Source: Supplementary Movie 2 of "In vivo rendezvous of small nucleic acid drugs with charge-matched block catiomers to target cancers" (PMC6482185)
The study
The authors make a Y-shaped polymer (YBC: two long PEG arms plus a short, positively charged polylysine chain) meant to carry small nucleic acids such as siRNA, and test how polymer and siRNA behave in solution, in blood and in tumour models.

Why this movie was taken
It is an in vivo FRET test of polymer and siRNA in the bloodstream. Blood vessels in the earlobe dermis of a living, anaesthetised BALB/c mouse are filmed by intravital confocal microscopy (20x objective, 561 nm excitation). Three solutions go in through a tail-vein catheter: A594-labelled YBC (20 nmol) at 0 min, A647-labelled siRNA (2 nmol) at 4 min, and unlabelled YBC (20 nmol) at 9 min. Colour shows the FRET signal, the ratio of A647 to A594 emission, on a rainbow scale (blue low, magenta high; bar 0 to 0.8); a higher ratio means the two dyes are closer together. Single panel; the printed clock runs from 0 to 15 min. Scale bar 50 µm.

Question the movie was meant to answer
Does the FRET signal in the vessels change over time and with the injections, and if so, when and how?

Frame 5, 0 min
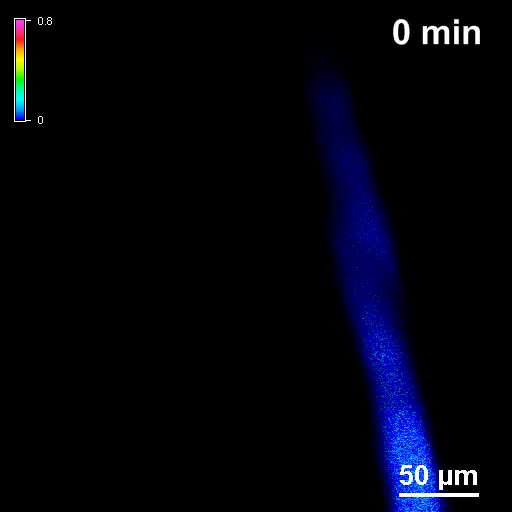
A dermal blood vessel of the mouse earlobe, roughly 35 µm across and probably a small venule or arteriole, serves here as a living test tube. Its plasma carries salts, proteins and nucleases that can pull a charge-paired carrier and its cargo apart, while the kidney rapidly filters out small free siRNA. YBC's polylysine should bind the siRNA phosphate backbone, with the PEG arms shielding the pair. Because such a small complex probably binds reversibly, excess free polymer in the blood could shift the equilibrium toward the bound state. The staged injections probe this: donor-labelled polymer first, then acceptor-labelled siRNA, then more unlabelled polymer. Energy transfer needs the two dyes within about 10 nm, so a raised ratio would report siRNA held on the polymer.

At 0 min only A594-YBC is due in the blood, and the lumen shows a ratio near zero, as expected with no acceptor present. The scattered slightly higher pixels are probably noise or donor bleed-through, and set the baseline. Signal is confined to the vessel, with dark tissue around it, so no leakage is evident. It is stronger toward one end, which could mean polymer is still arriving or that the vessel tilts out of focus; one frame cannot separate these.

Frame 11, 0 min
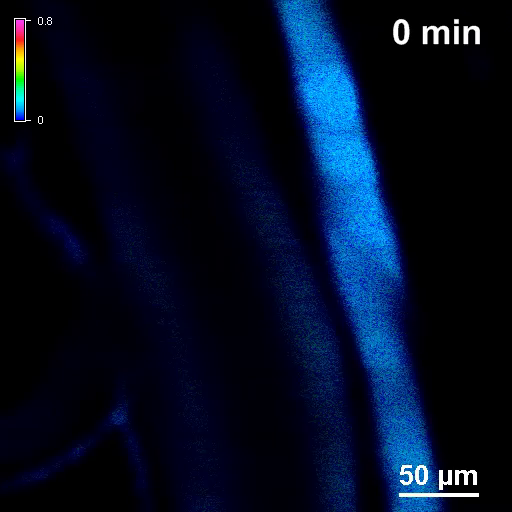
The blood is carrying the first bolus of A594-YBC through the dermal microcirculation in vascular order. The vessel seen earlier fills along its whole length first, then thin branches about 8 µm wide, probably capillaries, begin to show polymer, and finally two wide neighbouring vessels light up faintly. That order, all before the clock reaches 1 min, suggests arteriole, then capillaries, then venules, so the first vessel is probably an arteriole. Its uneven signal in the previous frame was mostly polymer still arriving, although its direction is uncertain because the scan itself takes time.

The arteriole's ratio settles low, around 0.1, slightly above the near-zero baseline given earlier. No siRNA is due yet, so this probably reflects A594 emission spilling into the A647 channel, not FRET, and is the better donor-only baseline. The dim venules are too noisy to compare. The tissue between vessels stays dark, so the polymer shows no visible leakage during this first pass.

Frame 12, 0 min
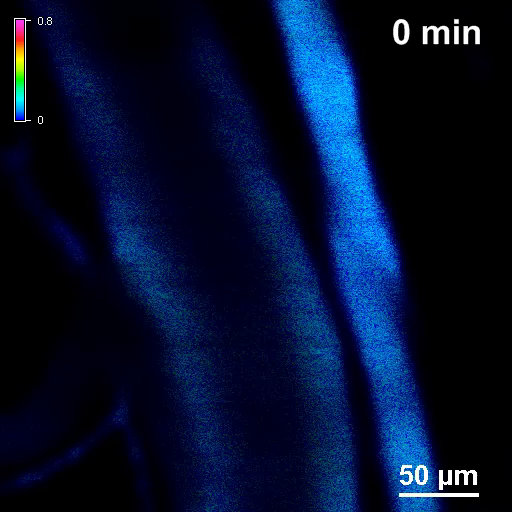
Labelled polymer is now returning through the venous side, probably along the walls of one large venule. The two faint bands have both strengthened since the previous frame. Each has a sharp outer edge, but its inner edge fades gradually into the dark space between them, which now carries sparse signal lower down. That pattern fits laminar flow: tributaries deliver polymer-rich blood along each wall, while the core still carries blood that has not yet received the bolus. The earlier reading of two neighbouring venules therefore needs correcting: they are more likely two streams in a single venule about 120 µm wide. If so, the core should fill in as the polymer recirculates and mixes; two separate vessels would keep a dark gap.

The arteriole remains near 0.1, and the venous streams are similarly low though noisier. With no acceptor yet due, this spread reflects delivery of A594-YBC, not siRNA binding. The tissue outside the vessels shows no obvious leakage.

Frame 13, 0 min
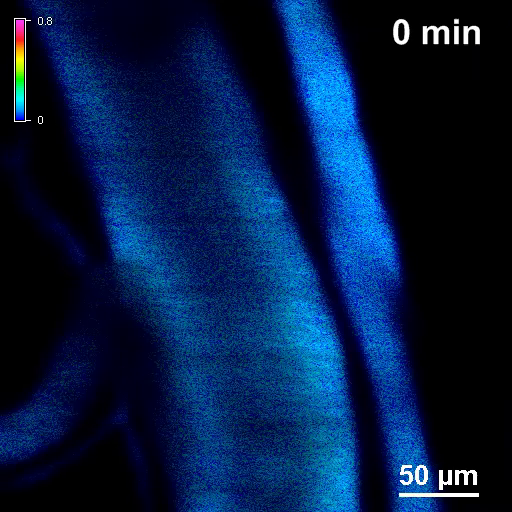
The first bolus of A594-YBC is now spreading across the large venule as its arterial peak passes. The venule's core, nearly empty in the previous frame, now carries signal between the two wall streams, though still at about half their strength. This confirms a single vessel fed by separate streams, with mixing incomplete. The core fades toward one end, but each image is built up line by line while the vessel is filling, so that gradient mostly records time within the scan and need not mean slower blood there. A curved side vessel about 30 µm wide has also filled, and runs toward the venule wall, so it is probably a tributary; it gained signal together with the venule's wall streams.

Meanwhile the arteriole has dimmed a little, mainly at its narrower end, as expected when a concentrated bolus gives way to blood in which the polymer is diluted through the circulation.

The ratio stays low, about 0.1 or just under, in both vessels. The brighter venule therefore reports more donor polymer, not FRET, and the tissue outside still shows no clear leakage.

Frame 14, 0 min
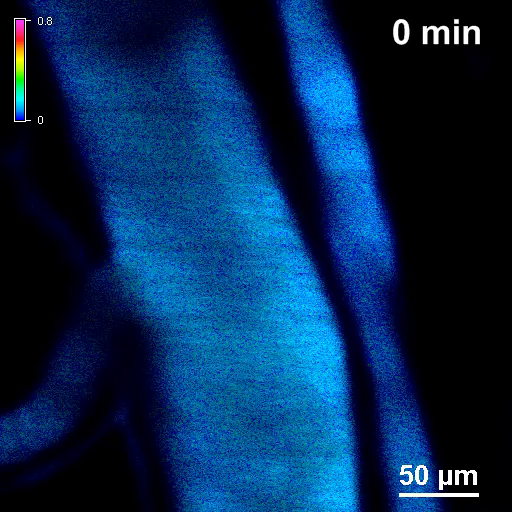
The venule is now nearly filled with A594-YBC as returning streams mix with later-arriving blood. Its core has brightened since the previous frame and the wall-to-core contrast has flattened, though a wall stream beside the arteriole persists. A dark patch at one end brightens in the same proportion as the core around it. It is therefore unlikely to hold slow, polymer-poor blood; more probably the lumen there is partly shaded by overlying tissue or lies out of focus. The curved side vessel can be followed faintly up to the venule wall, supporting its role as a tributary. It has nearly stopped brightening although it stays much dimmer than the venule, so it probably lies out of focus and its brightness says little about how much polymer it delivers.

The arteriole has dimmed further, and its mid-section is up to about 8 µm narrower. This could be brief constriction, but tissue movement could look the same.

As donor signal rises, the venule's ratio becomes less noisy and settles near the arteriole's, just under 0.1. This agreement despite different brightness supports a shared donor-only baseline, with no sign of FRET.

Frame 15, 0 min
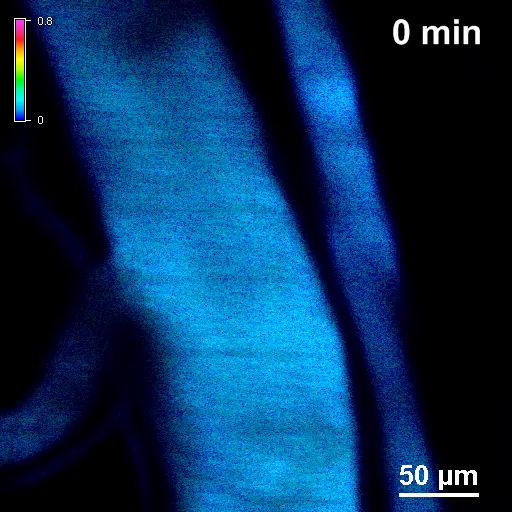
The dermal circulation is nearing even mixing of A594-YBC, with the venule still receiving polymer-rich blood that left the arterial side earlier. The venule's core has brightened to nearly match its wall streams, so the layered pattern has mostly gone. The dark patch between the streams at one end keeps its place, yet it brightens in proportion to the core. The blood there is therefore probably filling like the rest, seen through overlying tissue or slightly out of focus.

The arteriole has dimmed further and its signal is more even, consistent with the bolus peak having passed. Its mid-section has regained most of the width it lost in the previous frame, so that narrowing was brief and more likely tissue movement than a lasting constriction. The side vessel has dimmed slightly while the venule's core still rises, so its own peak may already have passed; because it is probably out of focus, its low brightness cannot rule it in or out as a major source.

The ratio stays just under 0.1 in both large vessels: donor is redistributing, without detectable FRET or leakage into the tissue.

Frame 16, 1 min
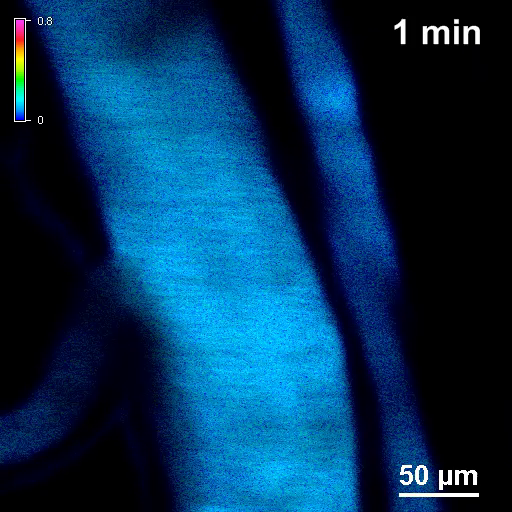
The venule's blood is close to evenly mixed with A594-YBC. Its core has brightened slightly and now matches or exceeds the walls, so the wall-hugging streams of the first pass are essentially gone. That fits the bolus's slower fraction arriving in the core while more dilute blood follows along the walls, although a small focus change could also dim the edges.

The wall facing the arteriole and the opposite wall beyond the side vessel's junction both dim by roughly a tenth or slightly more. Because the wall with no junction fades as much, the side vessel need not be adding polymer-poor blood, and the dimming gives no clue to flow direction. The dark patch at one end brightens with the core but stays darker than its surroundings, which favours a lumen partly shaded or out of focus over late or polymer-poor inflow.

The arteriole has faded further. Ratios remain near 0.1 or just below, the donor-only baseline before siRNA, with no visible leakage.

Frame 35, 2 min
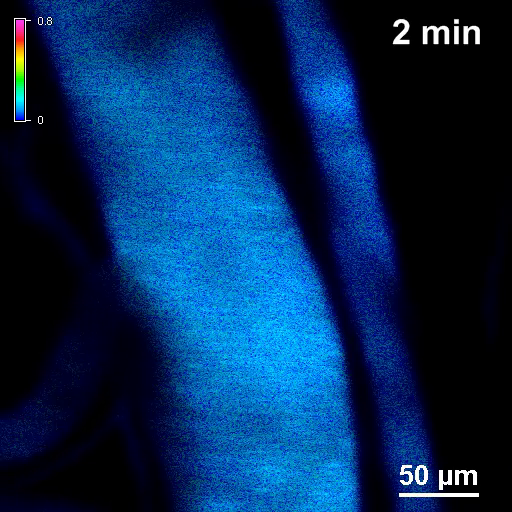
The first-pass transient has ended and A594-YBC settles into recirculation, with the vessels no longer moving together. The venule's core dims by only about 5% over this interval and the side vessel by more, while the arteriole fades to a low shortly after the 1-min mark and then brightens again by roughly a fifth. The arterial recovery fits polymer-rich venous blood coming round again after a more dilute stretch, although a slight depth change could contribute, since a very faint thin vessel has appeared beyond the arteriole. The small venous fall fits polymer still diluting through the blood volume; rapid bulk clearance is unlikely. Bleaching is a weak explanation because flow keeps replacing the blood.

The thin branches beside the venule slowly brighten as the venule's core fades, so some polymer may be collecting in them or on their walls.

The venule's dark patch and a brighter spot in the arteriole stay in place while blood flows past, so vessel depth or overlying tissue probably sets them.

The ratio drifts slightly lower, to about 0.05-0.07, and is still the pre-siRNA baseline. The dark gap between venule and arteriole shows no visible leakage.

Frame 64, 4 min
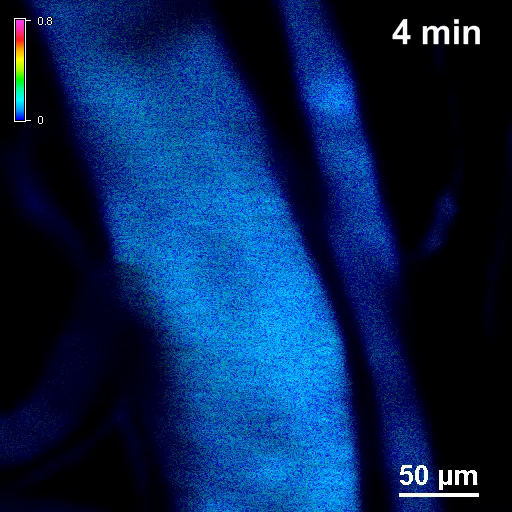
The circulating A594-YBC has levelled off: the venule and arteriole each lose only about 4% of their brightness over about two minutes, so dilution is essentially complete and any clearance is slow. The ratio stays near its donor-only baseline, and although siRNA is due at 4 min, no rise shows yet; the labelled siRNA has probably not reached the ear.

The one abrupt change comes late in the 2-min reading, when a short capillary-sized branch beside the arteriole shows polymer and then persists. A closed or plugged branch may have opened to flow, since the polymer was already in the arteriole. However, at the same moment the venule's near edge softens, faint signal appears in the gap between the two large vessels, and other thin vessels become slightly clearer. A small shift in depth explains all of these together, so I favour it over recruitment. For the same reason, the faint gap signal is not good evidence of leakage.

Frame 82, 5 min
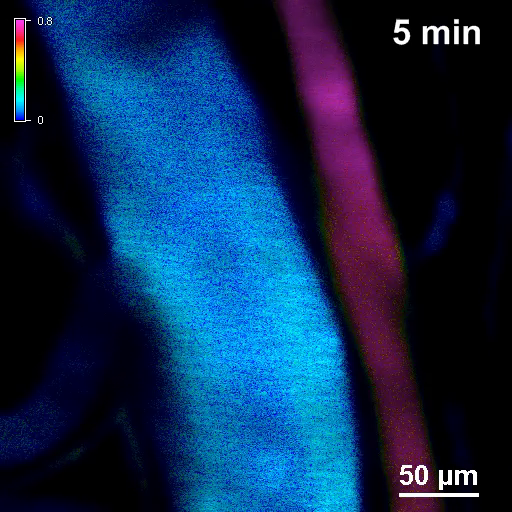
The first pass of A647-siRNA has reached the ear, and acceptor emission jumps in the arteriole while the venule lags. The arteriole leaves its donor-only baseline about 12 s into the 5-min reading and reaches 0.8, the top of the scale, within one 4-s scan. It then dips to about 0.5, climbs back to 0.8 and eases to about 0.7, so the siRNA arrives as uneven pulses, probably from incomplete mixing or an unsteady injection. Ratios at the end of each scan join those at the start of the next, so the apparent gradients along the vessel record time and do not show flow direction.

The simplest reading is that siRNA mixed with circulating A594-YBC on its way from the tail vein and bound within seconds. The arteriole also dims by about a third as the bolus enters, which fits dilution by the injected fluid or donor quenching. Direct A647 excitation may inflate the peaks; the ratio after mixing will test binding better.

About 12 s later the venule's two walls just begin to rise, to about 0.1, with the core still at baseline, repeating the laminar return. The short branch beside the arteriole remains low, so it is not rapidly fed from that arteriole.

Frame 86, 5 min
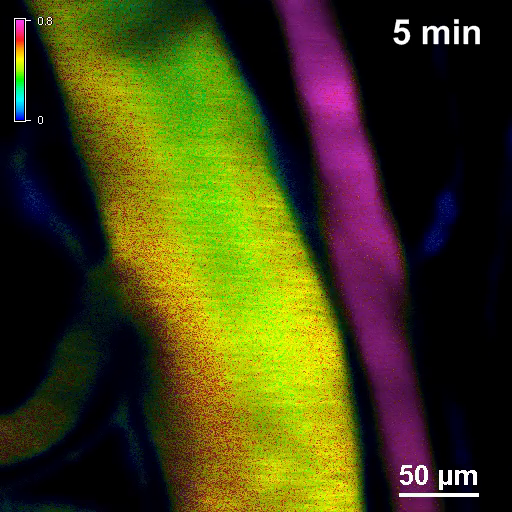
The siRNA bolus is now reaching the venous side, and the venule's ratio climbs steadily from about 0.1 to 0.4-0.55 within 16 s while the arteriole stays near the top of the scale. The two wall streams lead and the core follows, so blood delivery, rather than slow binding, probably sets the pace. This fits siRNA still sitting on A594-YBC after crossing the microcirculation, but direct A647 excitation is not yet excluded.

The side vessel has also risen, to about 0.45 and slightly higher at its far end. The venule's highest ratios lie along the wall on the junction side, increasing along its length. As the ratio is climbing during each line-by-line scan, that increase cannot show which way the blood flows.

The arteriole dips slightly, to about 0.7, then recovers to nearly 0.8, a weaker repeat of the earlier pulses that fits uneven injection or recirculation. The short branch beside it remains near baseline, suggesting slow flow holding earlier polymer. The gap between the large vessels shows no clear siRNA leakage.

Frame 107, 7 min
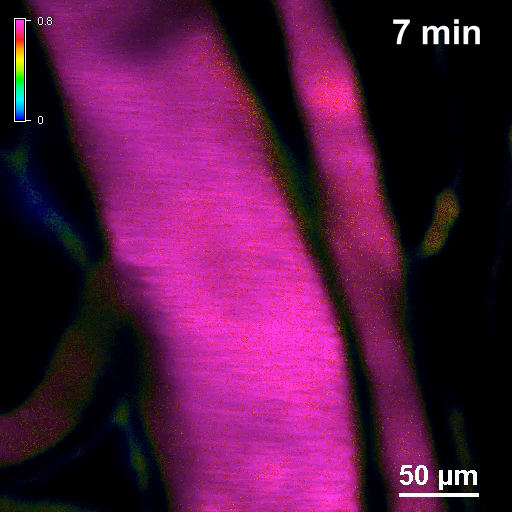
The siRNA is now distributed through the dermal circulation, and the first-pass gap between arteriole and venule has closed. The venule's ratio climbs quickly, first along the wall on the junction side, then across the core, reaching nearly 0.8 early in the 6-min reading and then holding. The edge facing the arteriole, which led a few seconds earlier, now lags at 0.55-0.65 before mostly catching up. The arteriole eases to about 0.72-0.75, as expected once the acceptor-rich bolus has passed.

A high plateau in mixed blood fits siRNA staying on A594-YBC better than a bolus artefact, although direct A647 excitation could still contribute. Unlabelled YBC, due at 9 min, should separate them: competition for siRNA would lower true FRET but not direct excitation.

The short branch rises from baseline to about 0.55, starting some 45 s after the arteriole, so it is perfused, only late. The faint signal between the large vessels also rises, but slowly, still only about 0.25-0.4 when both neighbours are above 0.7. Out-of-focus light from them would jump at once, so part of it probably comes from a slowly exchanging layer or thin vessel; it does not spread outward.

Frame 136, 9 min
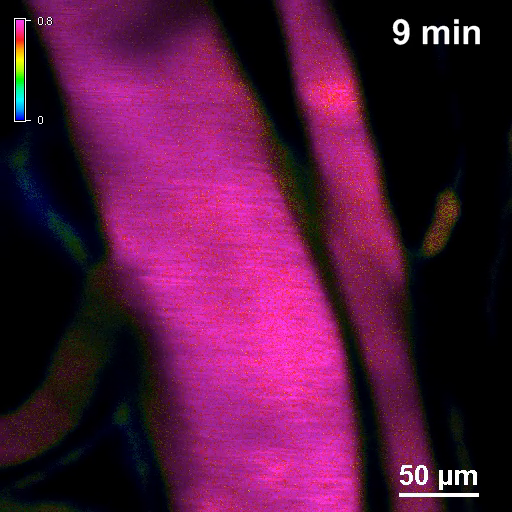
The siRNA-polymer complex is close to a steady state in the circulating blood, with only a slow decline. Venule and arteriole lose about 0.005 ratio units per minute together, from just under 0.8 and just over 0.7. There is no front and no core-to-wall order, so this is not a new bolus arriving. Probably a little siRNA is being cleared or degraded, or is falling off A594-YBC. The scale's ceiling may hide part of the fall.

In the same study's naked-siRNA recording, the vessels blur into a tissue haze by about 4-6 min. Here the vessels stay sharp against dark tissue about four minutes after the siRNA arrived, which favours retention by the polymer.

The short branch creeps up to about 0.6, and the faint layer between the large vessels continues its slow rise to about 0.35-0.45. Both seem to exchange slowly with the main blood stream; neither spreads, so there is still no clear leakage.

Unlabelled YBC is due now, but no abrupt drop has appeared. Because its dose equals the labelled dose, rapid exchange should replace roughly half the labelled partners and lower FRET within seconds of arrival.

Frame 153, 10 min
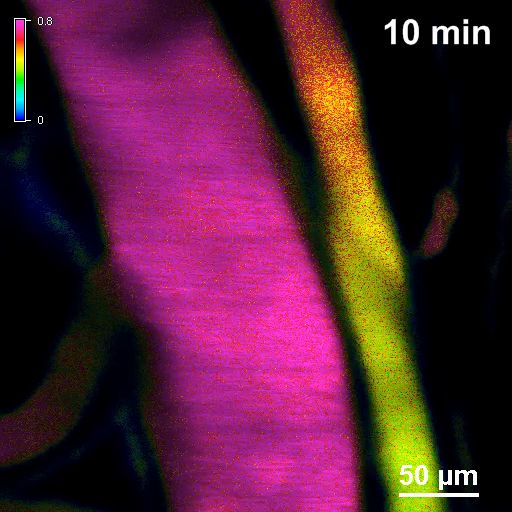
The unlabelled YBC has reached the ear's arterial side and is competing for siRNA. The arteriole holds just above 0.7 through the whole 9-min reading. Then, about 4-8 s into the 10-min reading and a little over a minute after the scheduled injection, its ratio drops abruptly to 0.45-0.6. The venule stays near 0.75, so this is a first pass in arterial-to-venous order, not general clearance or bleaching. The fall along the vessel matches the fall expected during one line-by-line scan, so it records how fast the blood changes, within about 4 s, and not flow direction.

Unlabelled polymer alone would dilute both dyes equally and leave the ratio unchanged. The fall therefore implies that siRNA has moved off A594-YBC, probably onto unlabelled partners, within the seconds of transit from the tail vein. This shows that much of the earlier signal was true FRET and that binding is reversible. Direct A647 excitation may explain some of what remains.

The short branch has crept up to about 0.65, still receiving older blood. If exchange is at work, the venule should fall next.

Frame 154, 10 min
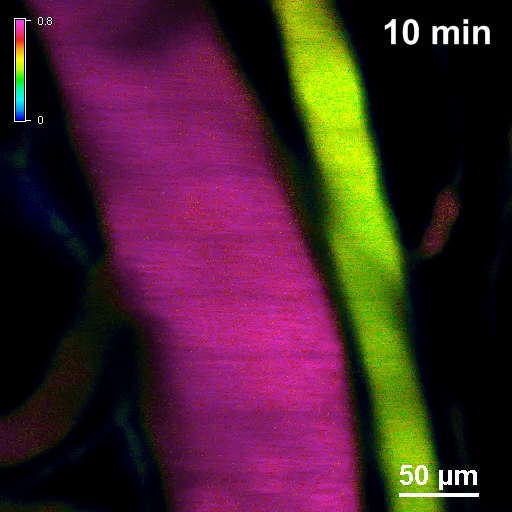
Unlabelled YBC now occupies the whole visible arteriole, and siRNA along its length is losing energy transfer from its A594-YBC partners. The part that was still near 0.6 in the previous frame has fallen to about 0.43 and matches the rest, which has slipped slightly to just above 0.4.

The arteriole also brightens by about a tenth or more where its ratio falls. Released donor would recover emission this way, but in the same scan the venule and side vessel dim by roughly a fifth to a third with little or no fall in ratio. A shift in depth or detection may therefore be acting too, and brightness cannot be used as proof of release. The ratio remains well above the donor-only baseline, which fits partial replacement, with siRNA shared between labelled and unlabelled polymer, plus some possible direct A647 excitation.

The venule stays near 0.75, without lower-ratio wall streams, and the short branch holds near 0.65. Both still carry blood from before the competitor arrived. The tissue shows no new leakage.

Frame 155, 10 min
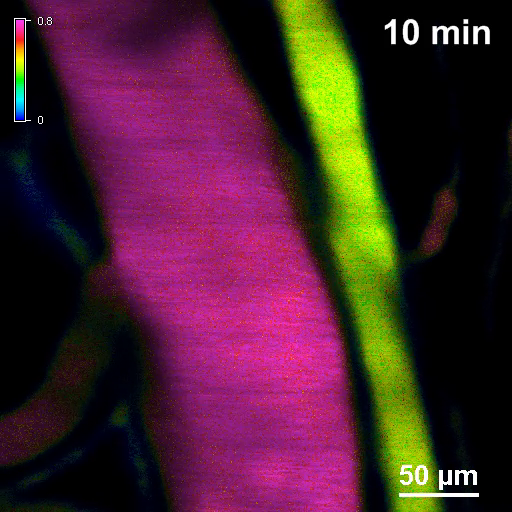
The competitor-rich blood is still passing through the arteriole while the venule awaits it. The arteriole's ratio is flat at just above 0.4 from end to end, so over these few seconds siRNA neither leaves A594-YBC further nor returns to it measurably.

The venule stays around 0.75, core and walls alike, without the paired low-ratio wall streams that marked the siRNA's arrival, so exchanged complexes have not clearly returned through the veins. The short branch also holds near 0.65.

The mouth of the side vessel abruptly shows a high ratio close to the venule's own, and nearly doubles in brightness. At the same moment the arteriole's mid-section looks up to about 8 µm narrower and the nearby short branch appears displaced. Such simultaneous changes in separate vessels favour a small movement of the ear, bringing venule blood into view at the junction, so constriction is unproven and the high ratio at the mouth is not a new event in the exchange.

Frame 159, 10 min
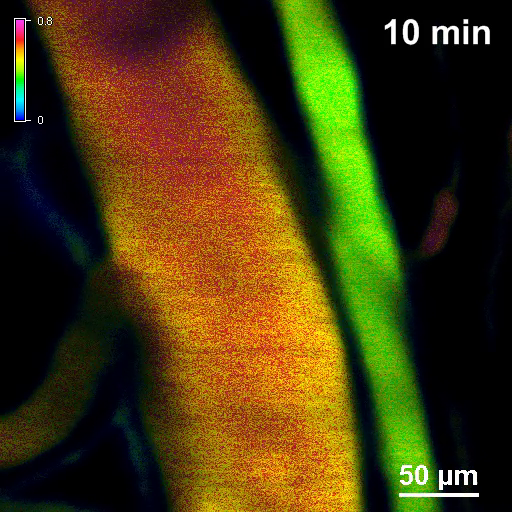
The siRNA is now losing energy transfer on the venous side too, as blood carrying unlabelled YBC returns through the venule about 16 s after it reached the arteriole. The venule's ratio starts falling along the wall facing the arteriole, then along the opposite wall, and finally across the core, which goes from about 0.75 to roughly 0.6 while the walls reach 0.55. The core appears to lag at one end, but those lines are simply scanned earlier during the fall. The wall-first order repeats both earlier arrivals and ties the fall to blood delivery, not bleaching or siRNA degradation. It fulfils the exchange prediction: siRNA probably redistributes from A594-YBC onto unlabelled chains as they mix.

The side vessel also drops to about 0.5, and its mouth loses its high ratio, so it too receives exchanged complexes. The short branch remains near 0.65, again a late receiver.

The arteriole falls a little further, to about 0.37, so competitor is still arriving or exchange is continuing. No new leakage is evident.

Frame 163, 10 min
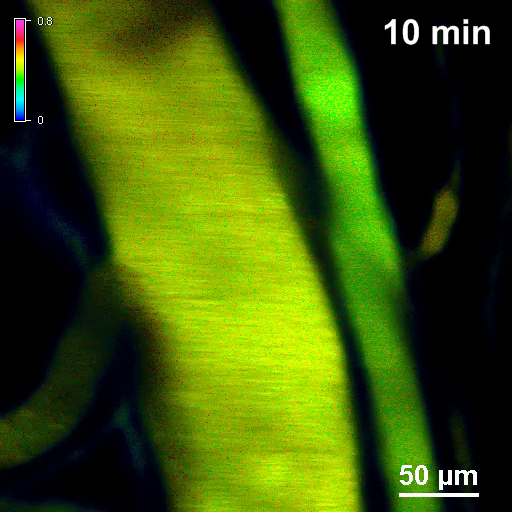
The exchange is now spreading through the whole venule, and its siRNA is losing energy transfer from core and walls alike. The venule falls from about 0.6 to roughly 0.44, steeply at first and then more slowly, and the layered wall-to-core pattern disappears. The venule remains bright, so the complexes are changing partners, not simply leaving the blood. Above the donor-only baseline, the ratio has lost nearly half of its earlier excess, which fits siRNA shared between equal doses of labelled and unlabelled YBC. This match is only approximate, because the ratio is not linear in binding and may include direct A647 excitation.

The short branch drops too, from about 0.66 to 0.46, starting roughly half a minute after the arteriole, so exchanged complexes have reached this late receiver.

The arteriole has stopped falling, near 0.37, and dims by about a tenth, so the first pass of the injected bolus is probably ending; no rebound in its ratio is visible. No new leakage is evident.

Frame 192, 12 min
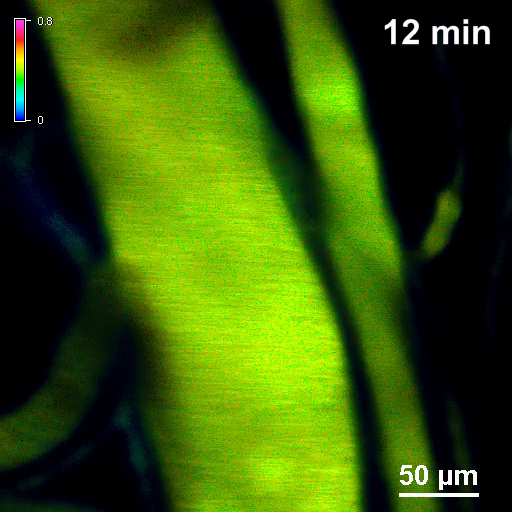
The siRNA is settling into a new balance between labelled and unlabelled YBC as the competitor mixes into the whole blood volume. The venule finishes its fall in the 11-min reading, at about 0.40, and the arteriole lies just below it, at about 0.38. The gap between the two vessels has narrowed mainly because the venule came down.

From then on both vessels creep upward together at about 0.01 ratio units per minute. This shared, slow rise is not a local arterial rebound after a competitor-rich bolus, which should lift the arteriole alone. It points to a change in the whole circulating pool, in which siRNA may be drifting back to A594-YBC, for example as unlabelled chains leave the blood. A rise argues against acceptor bleaching or siRNA breakdown as the main cause of the earlier drop.

The short branch completes its fall from about 0.46 to 0.39 and stays there, with no measurable dip and recovery. The shared level, well above the donor-only baseline, fits partial replacement with siRNA still polymer-bound. No new leakage is evident.

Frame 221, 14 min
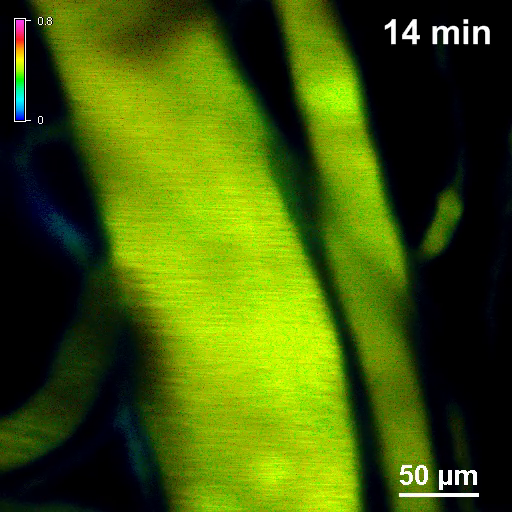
The siRNA stays shared between labelled and unlabelled YBC, and the balance keeps drifting slightly back towards A594-YBC. The venule and arteriole rise together by about 0.02, to 0.41-0.44, at the same steady 0.01 per minute as before. There is no front and no wall-to-core order, so this is a slow change in the whole circulating pool rather than a new bolus. The short branch, near 0.4, stays essentially flat.

Unlabelled YBC entered last, so it is probably still spreading and leaving the blood faster than the older labelled polymer, which would free siRNA to rebind labelled chains. Slow late mixing could look the same. Net release or breakdown of siRNA should push the ratio down, so neither dominates here, and both vessels stay bright.

The thin vessels beside the venule keep low ratios, about 0.1 or less, yet grow brighter. They were dark before the first injection and lit up with the first polymer bolus, so autofluorescence does not explain them; labelled polymer held in slow vessels or on their walls, with little siRNA, is likelier. A faint loop there becomes clearer, probably through a small depth shift, with no spreading leakage.

